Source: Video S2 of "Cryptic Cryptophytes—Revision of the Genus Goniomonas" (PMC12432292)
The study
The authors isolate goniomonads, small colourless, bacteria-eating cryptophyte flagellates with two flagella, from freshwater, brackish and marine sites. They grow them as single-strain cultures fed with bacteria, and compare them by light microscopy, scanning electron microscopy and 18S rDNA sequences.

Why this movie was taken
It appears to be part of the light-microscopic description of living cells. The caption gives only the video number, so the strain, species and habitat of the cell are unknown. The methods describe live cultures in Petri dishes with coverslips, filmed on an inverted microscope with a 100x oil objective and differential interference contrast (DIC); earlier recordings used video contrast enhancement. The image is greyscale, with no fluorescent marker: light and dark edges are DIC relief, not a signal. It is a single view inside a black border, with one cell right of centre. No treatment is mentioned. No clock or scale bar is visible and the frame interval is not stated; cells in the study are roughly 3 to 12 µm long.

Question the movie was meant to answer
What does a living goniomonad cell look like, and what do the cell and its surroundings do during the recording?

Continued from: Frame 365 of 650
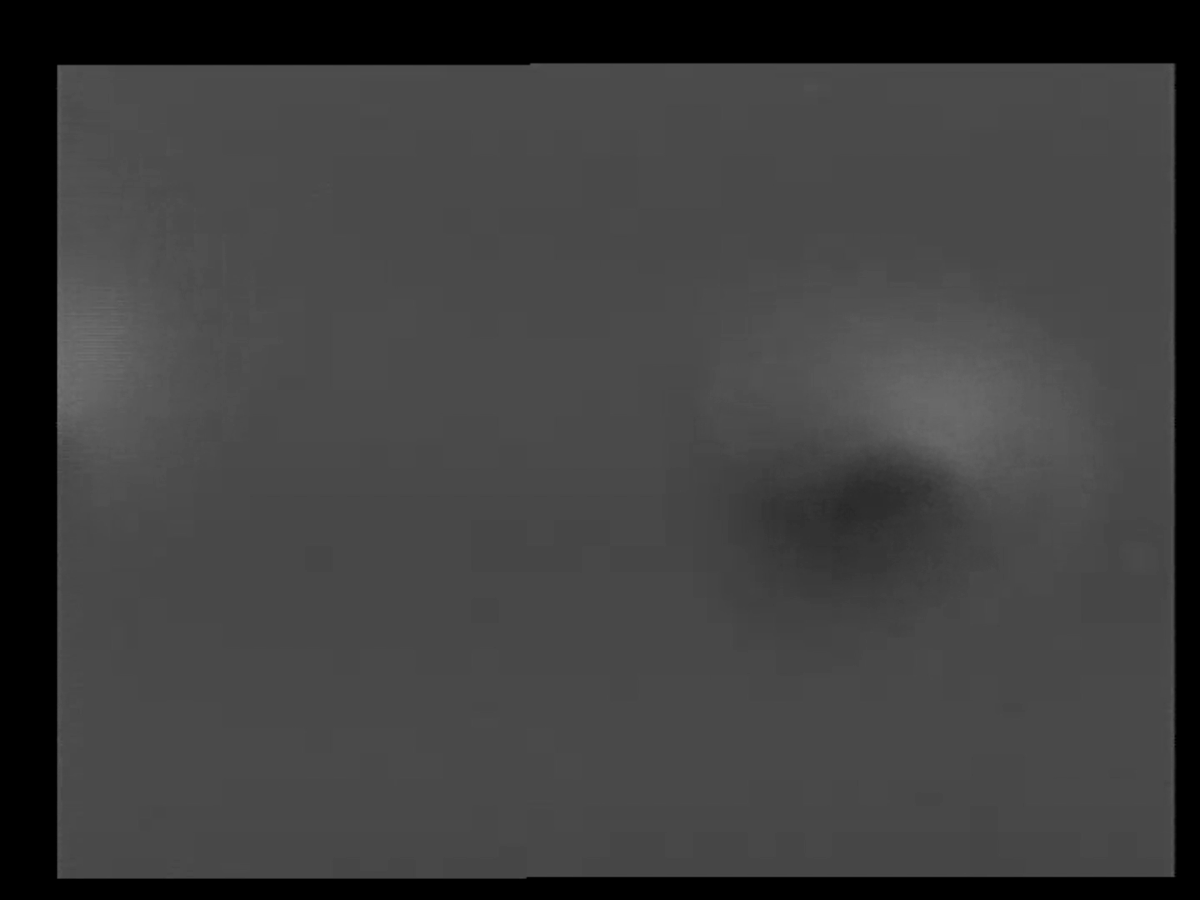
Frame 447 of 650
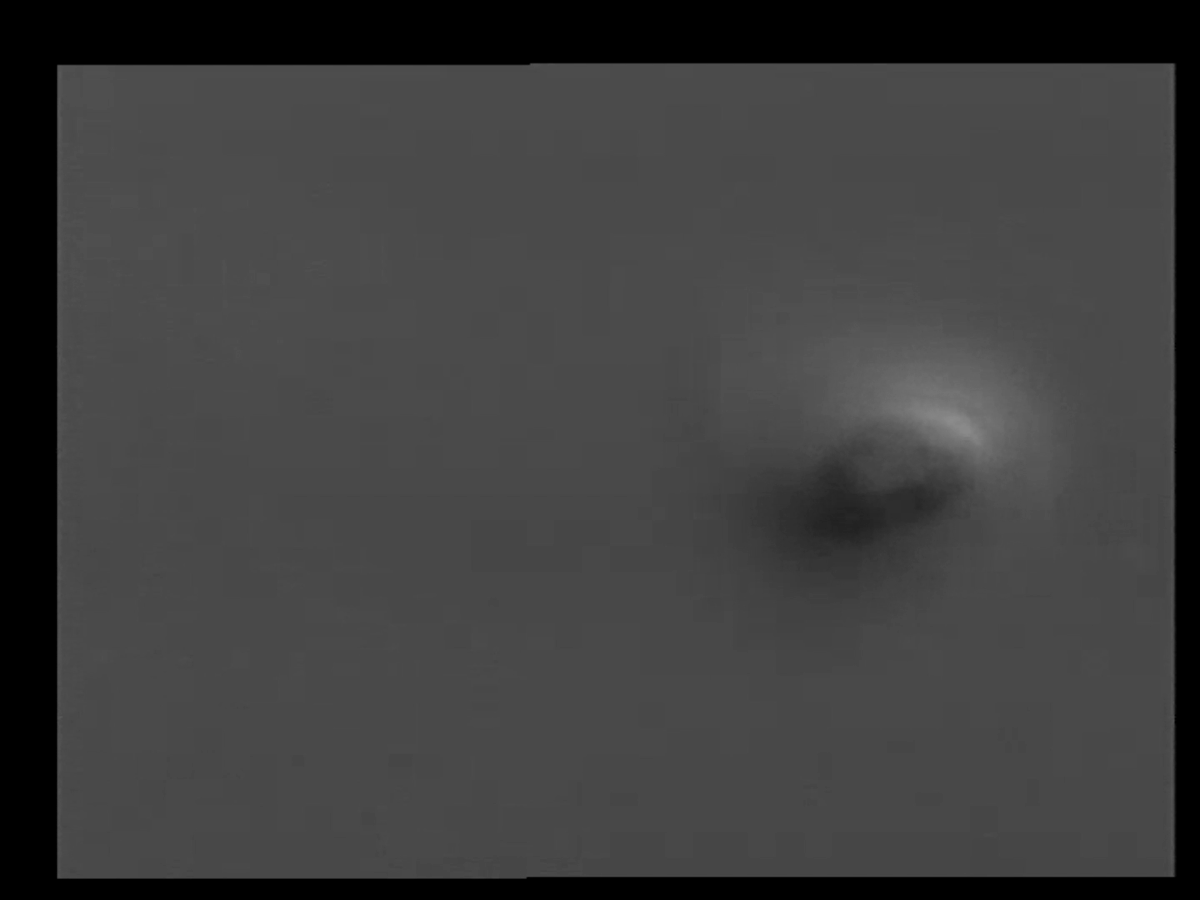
The resident goniomonad remains in place, and its fading and reappearance come from the focus rising further above it, then descending again, rather than from any change in the cell. The first part to regain definition is a small central cap with a sharp crescent along one flank, which supports a domed upper side. It does not confirm my earlier idea that the rear stands higher, because DIC shading alone could make one flank more distinct.

Meanwhile, the presumed swimmer leaves the field. A large, blurred body later crosses a corner on the same side, well away from the resident, and is gone soon after. Such a brief passage suits a goniomonad swimming freely above or below the focal plane. It could be the same cell circling back or another one, and a fast-carried clump remains possible; no flagella are resolved. The resident shows no visible response, although subtle flagellar changes would be hidden at this focus.

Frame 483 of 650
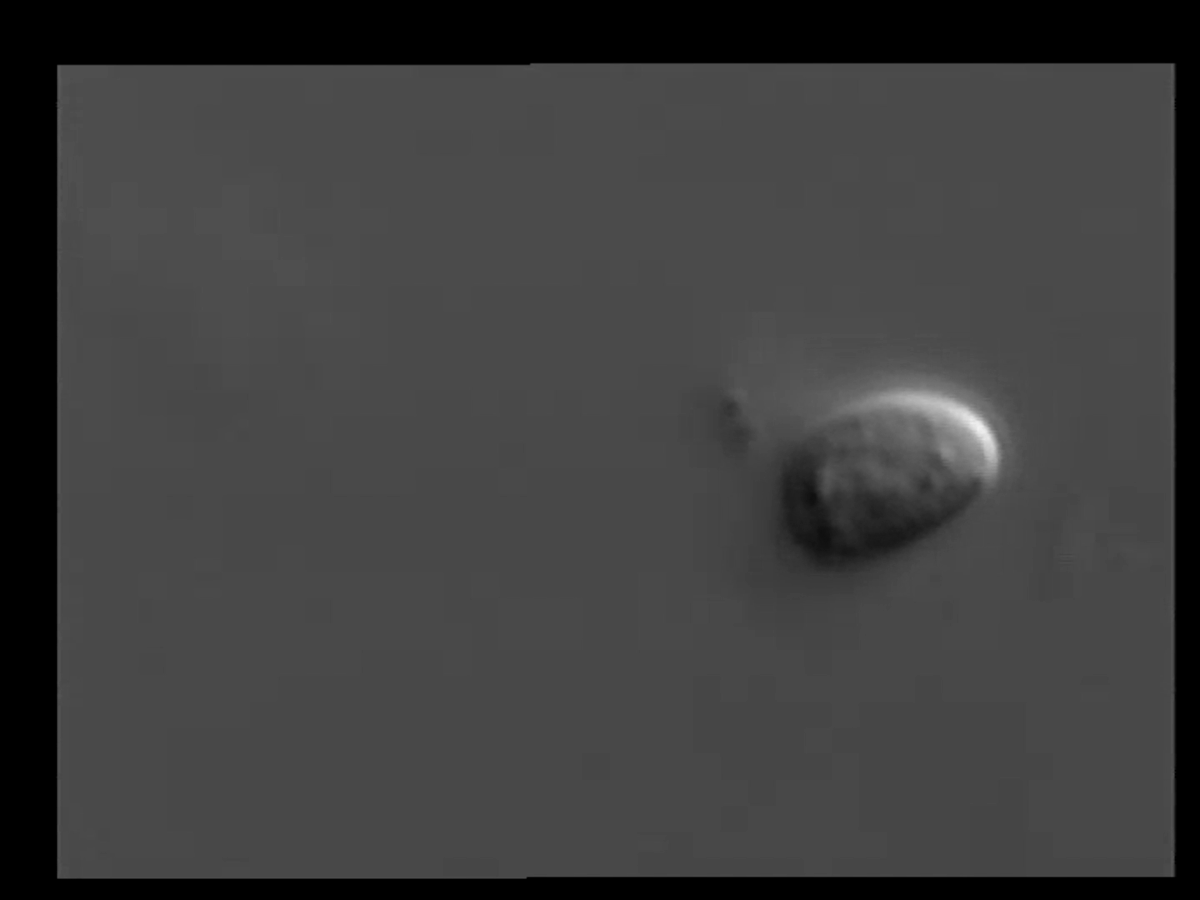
The resident goniomonad has stayed where it was and looks intact, so its return to full size is the focus descending through its domed upper side, not swelling. Small bumps cross the mid-cell first, then the whole outline firms up. The bumps resemble those seen on the way up, which fits granules lodged under a stiff periplast, although individual ones cannot be matched with certainty.

The rear and mid-cell sharpen before the blunt front, repeating in reverse the order seen on the ascent. That again favours a front lying lower or thinner than the rear, though DIC shading still limits this reading.

Just behind the front, the dark groove and uneven ridge reappear last. Finding them again at a similar depth makes a fixed structure likely, either the ejectisome band or a fold beside the feeding depression, with no sign of discharge. The presumed bacterial pair also returns beside the front corner, outside the cell, so it was probably neither eaten nor swept away while out of focus.

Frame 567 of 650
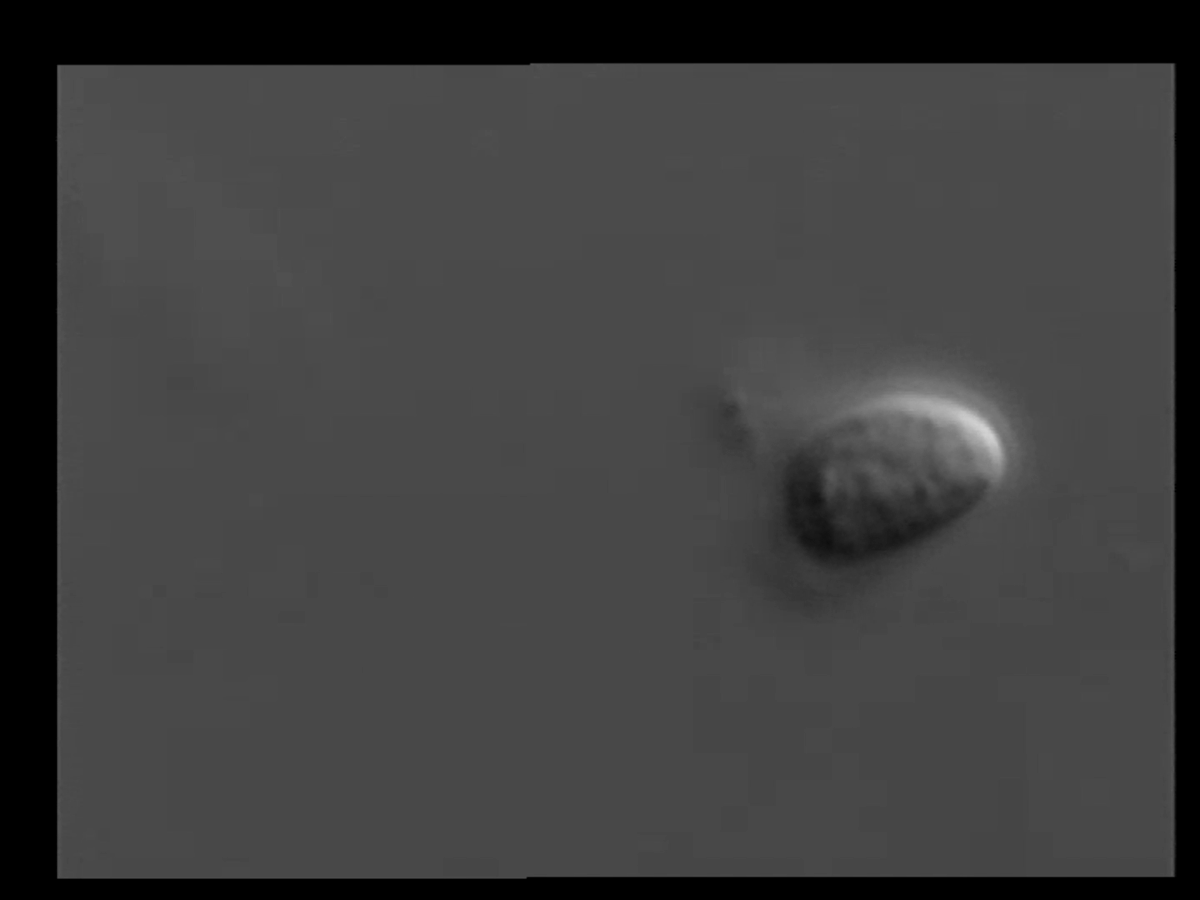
The goniomonad's body stays settled, and its internal structures hold their arrangement while the focus dips slightly deeper and then climbs back a little. A distinct granule and a small pit near the rear, along with the uneven ridge and groove behind the front, sharpen in place and soften again together. With no streaming or displacement visible, these are probably organelles or inclusions held in the cytoplasm, or relief of the stiff periplast. The ridge still fits an ejectisome band better than a fold, and nothing is discharged.

A short curved thread returns beside the front at the deepest point of this dip, then fades. It is visible while detail from the cell's upper half is still in view, a level at which no thread showed on the earlier climb although the body looked the same. The flagellum has therefore probably been raised higher beside the cell since then, so it changes posture while the body rests; the thread is too faint here to show a beat.

The bacterial pair stays just outside the front corner, uncaptured. Any rocking of the cell relative to it is too slight to count as movement. No swimmer returns.

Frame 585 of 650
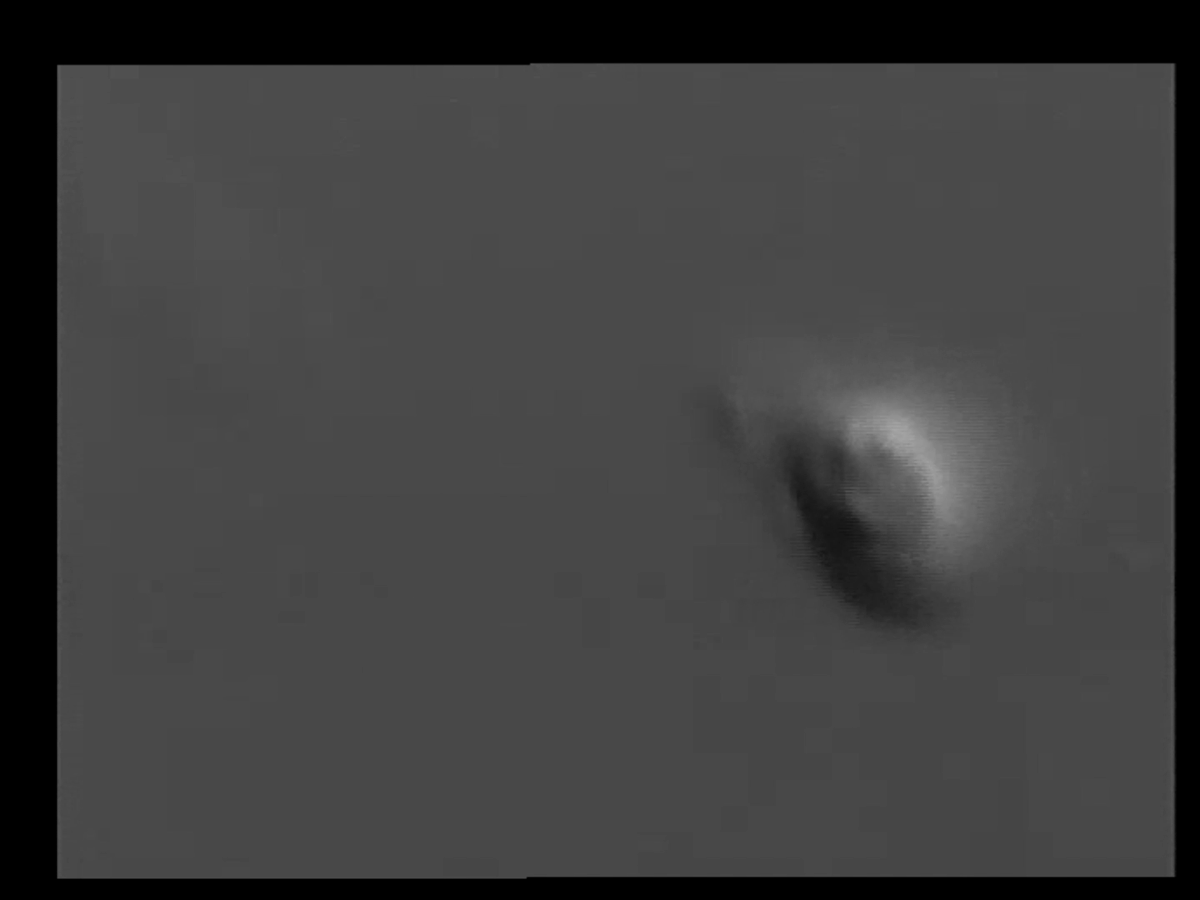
The resident goniomonad breaks its long rest and begins to move, first tilting and then swinging its body to a new orientation. It lies still at first. Its rear then blurs into a broad glow while the front corner stays better defined, so the rear probably lifts while the front remains near the glass. The whole cell loses definition, then reappears narrower, with its long axis turned steeply across its former line. The nearby bacteria soften only slightly, so refocusing alone cannot explain this.

The narrower outline fits a flattened cell rolling partly onto its edge, rather than contracting. The side nearest the bacteria shifts least, which suggests a pivot about the front, although front and rear can no longer be told apart with certainty. Renewed flagellar beating, perhaps with loosening attachment, is the likely drive, but no flagellum is resolved. A collision with an unseen swimmer passing overhead is possible. The trigger is unknown, and no bacterium is visibly captured.

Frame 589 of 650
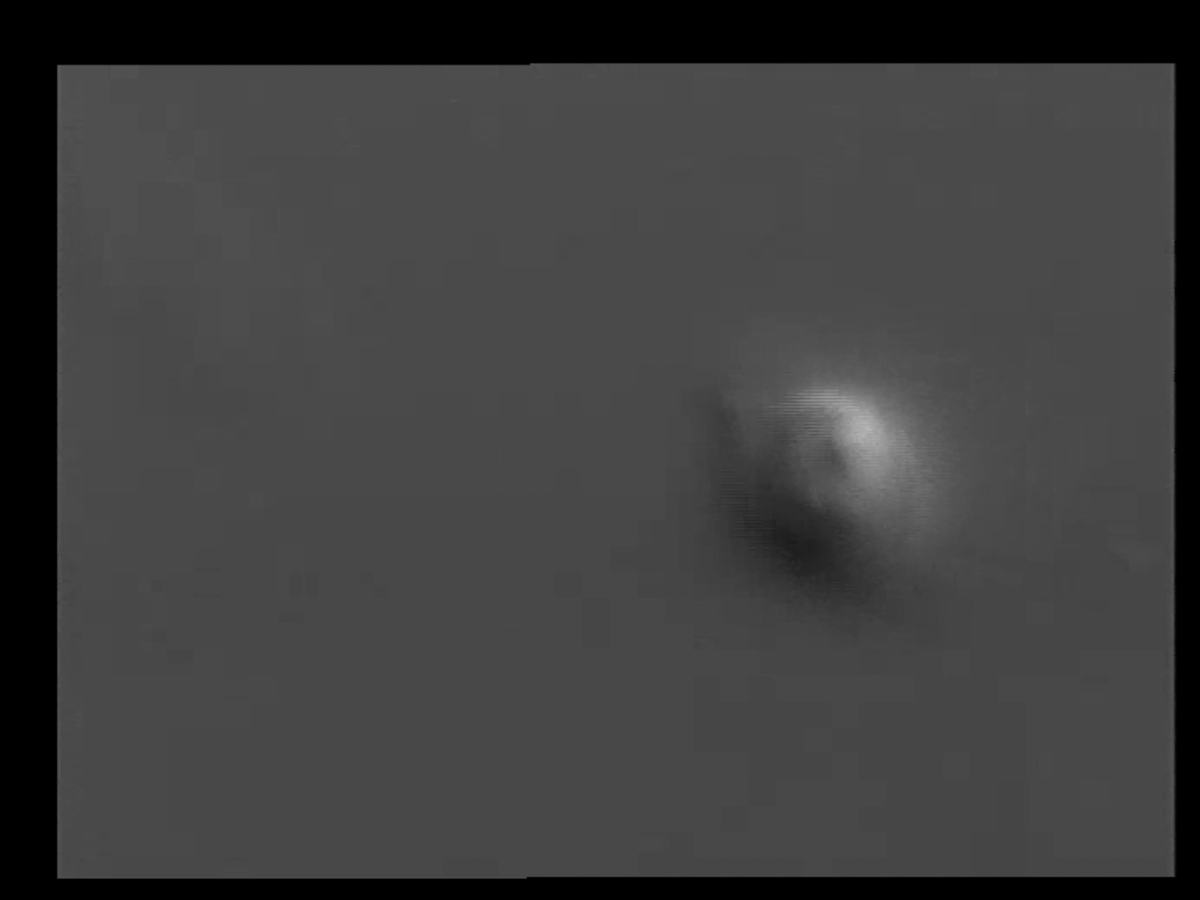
The goniomonad keeps turning and now also shifts bodily toward the bacteria beside its former front corner. Its narrow, steeply oriented outline broadens into a blurred, rounder one within a few frames, while its far flank draws inward and the opposite flank spreads toward the clump. Both flanks moving the same way weakens my earlier idea of a pivot about a fixed front.

The stiff periplast makes real rounding-up unlikely at this speed. The body is more probably rolling from its edge or tipping toward an end-on view. The nearby bacteria stay faintly visible in the same place, so the loss of sharp edges is probably the cell changing height as it turns. Interlace streaks along its margins fit rapid motion.

Flagellar beating remains the likely drive, perhaps as surface contact is lost, though no flagellum is resolved. Full detachment is not shown. The small central pit and ring cannot be matched to an organelle, and nothing shows a bacterium being taken in.

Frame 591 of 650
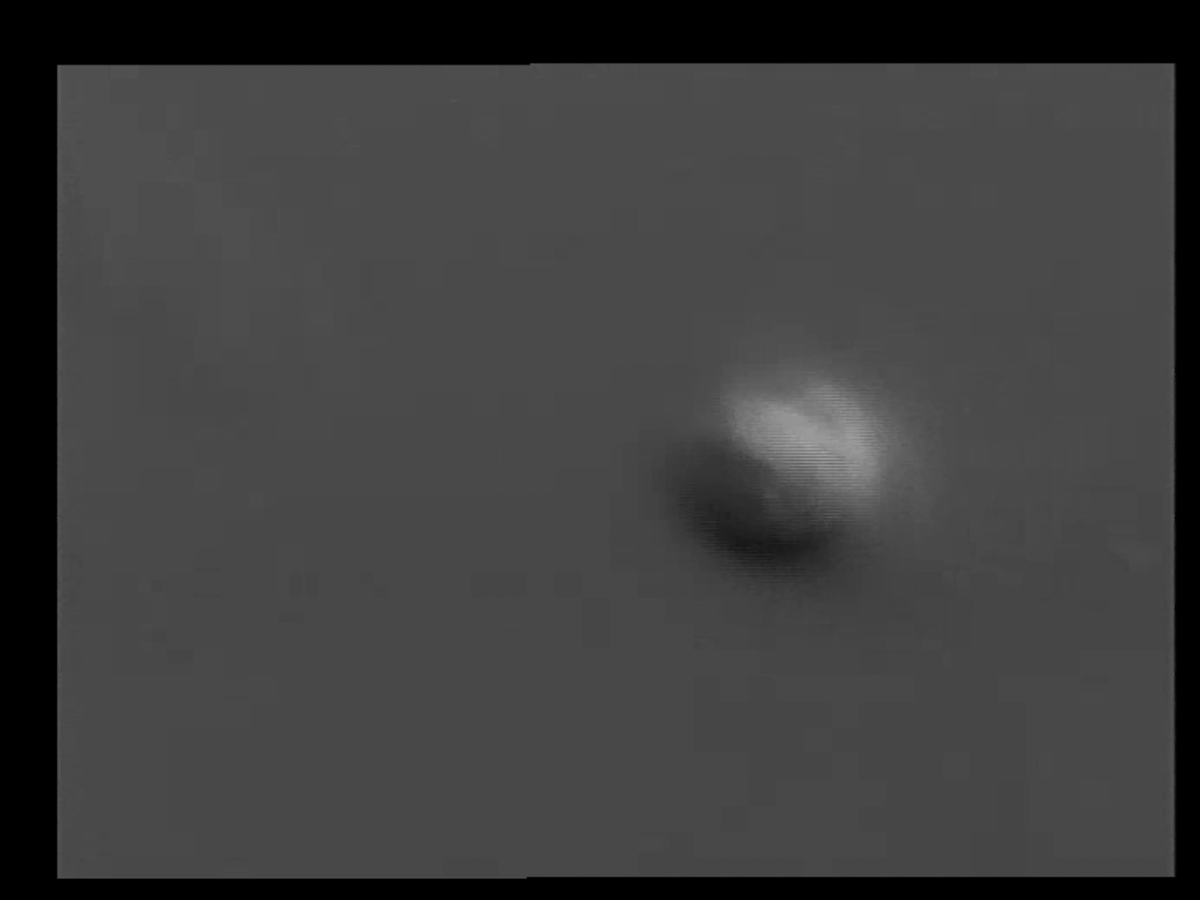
The goniomonad keeps tumbling and moves further in the same direction, by perhaps a quarter of its width in two frames. Both flanks advance together again, so the body is travelling as well as turning, which further weakens a pivot about a fixed front. Its elongated outline becomes shorter and more compact. In a cell stiffened by a periplast, that fits a flattened body rolling or tipping so that its length is foreshortened, rather than contracting.

The central pit disappears, and a shallow notch now separates two lobes on one flank. The notch could be the oblique front or a furrow turned into profile, but interlace combing shows that the cell moved between the two fields of this frame, so the two lobes may be partly a double image.

Flagellar thrust remains the probable drive, though no flagellum is resolved. A steady current would not readily explain such abrupt turning after a long rest. Complete release from the glass is likely but still unproven.

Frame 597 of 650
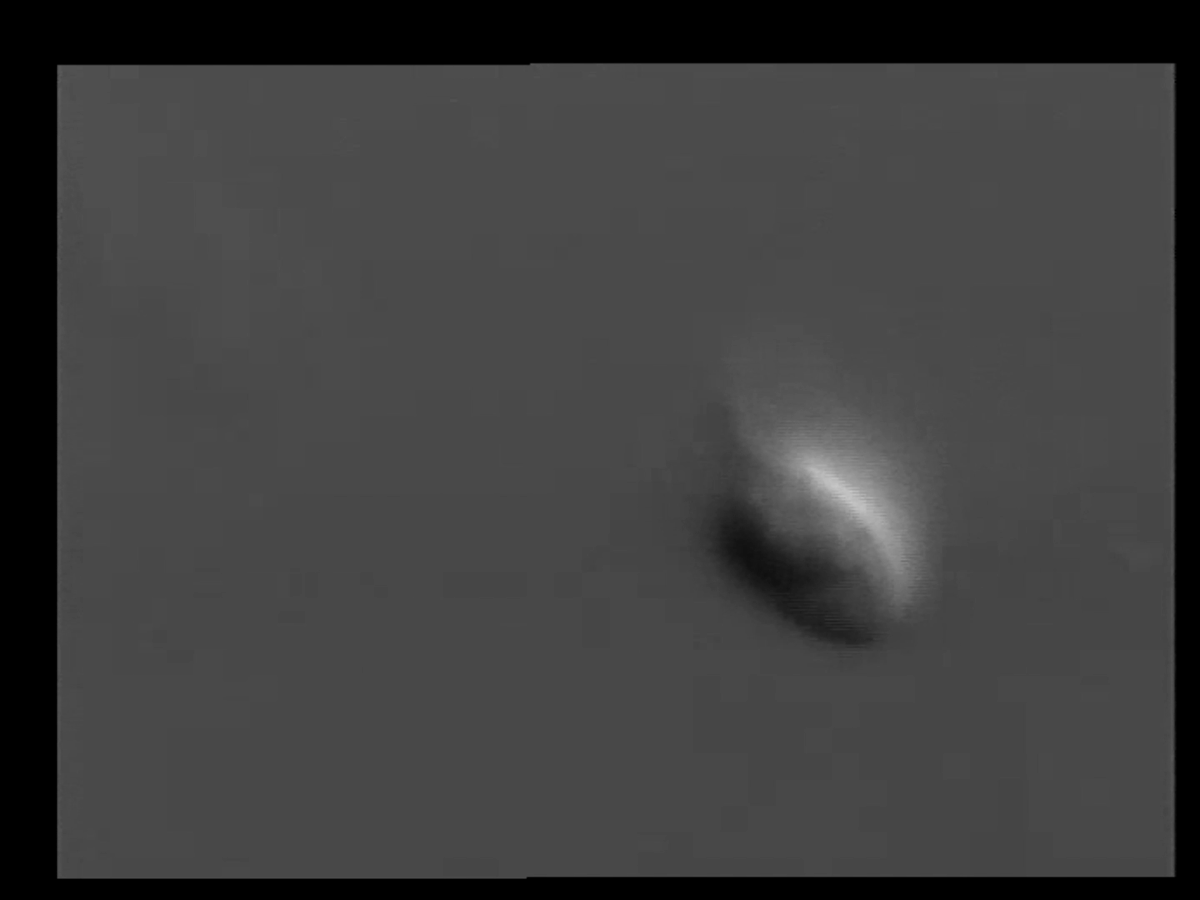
The goniomonad stops advancing toward the bacteria and then reverses, rolling as it goes, until one end tips into the focal plane. For two frames it hardly shifts, then over the next four it moves partway back and away from the clump by roughly a third of its width. Such a quick stop and reversal fits uneven flagellar thrust, or a cell swinging about a loose surface contact, better than a steady current. Its outline lengthens, becomes blurred and rounder, then lengthens again into a tapered body. Repeated broadening and narrowing fits a flattened, periplast-stiffened cell rocking or rolling as it moves better than contraction.

The end away from the clump and one flank become crisp while the end toward the clump remains a faint haze, so the body probably lies tilted through depth. The faint bacteria away from the cell do not sharpen with it, which favours the cell changing height over refocusing. The sharp ridge may be the body's edge or a furrow margin. The two lobes do not persist, strengthening the view that they were partly a double image.

Neither end can yet be identified as the front. No flagellum, ejectisome discharge or prey capture is resolved, and release from the glass remains unproven.

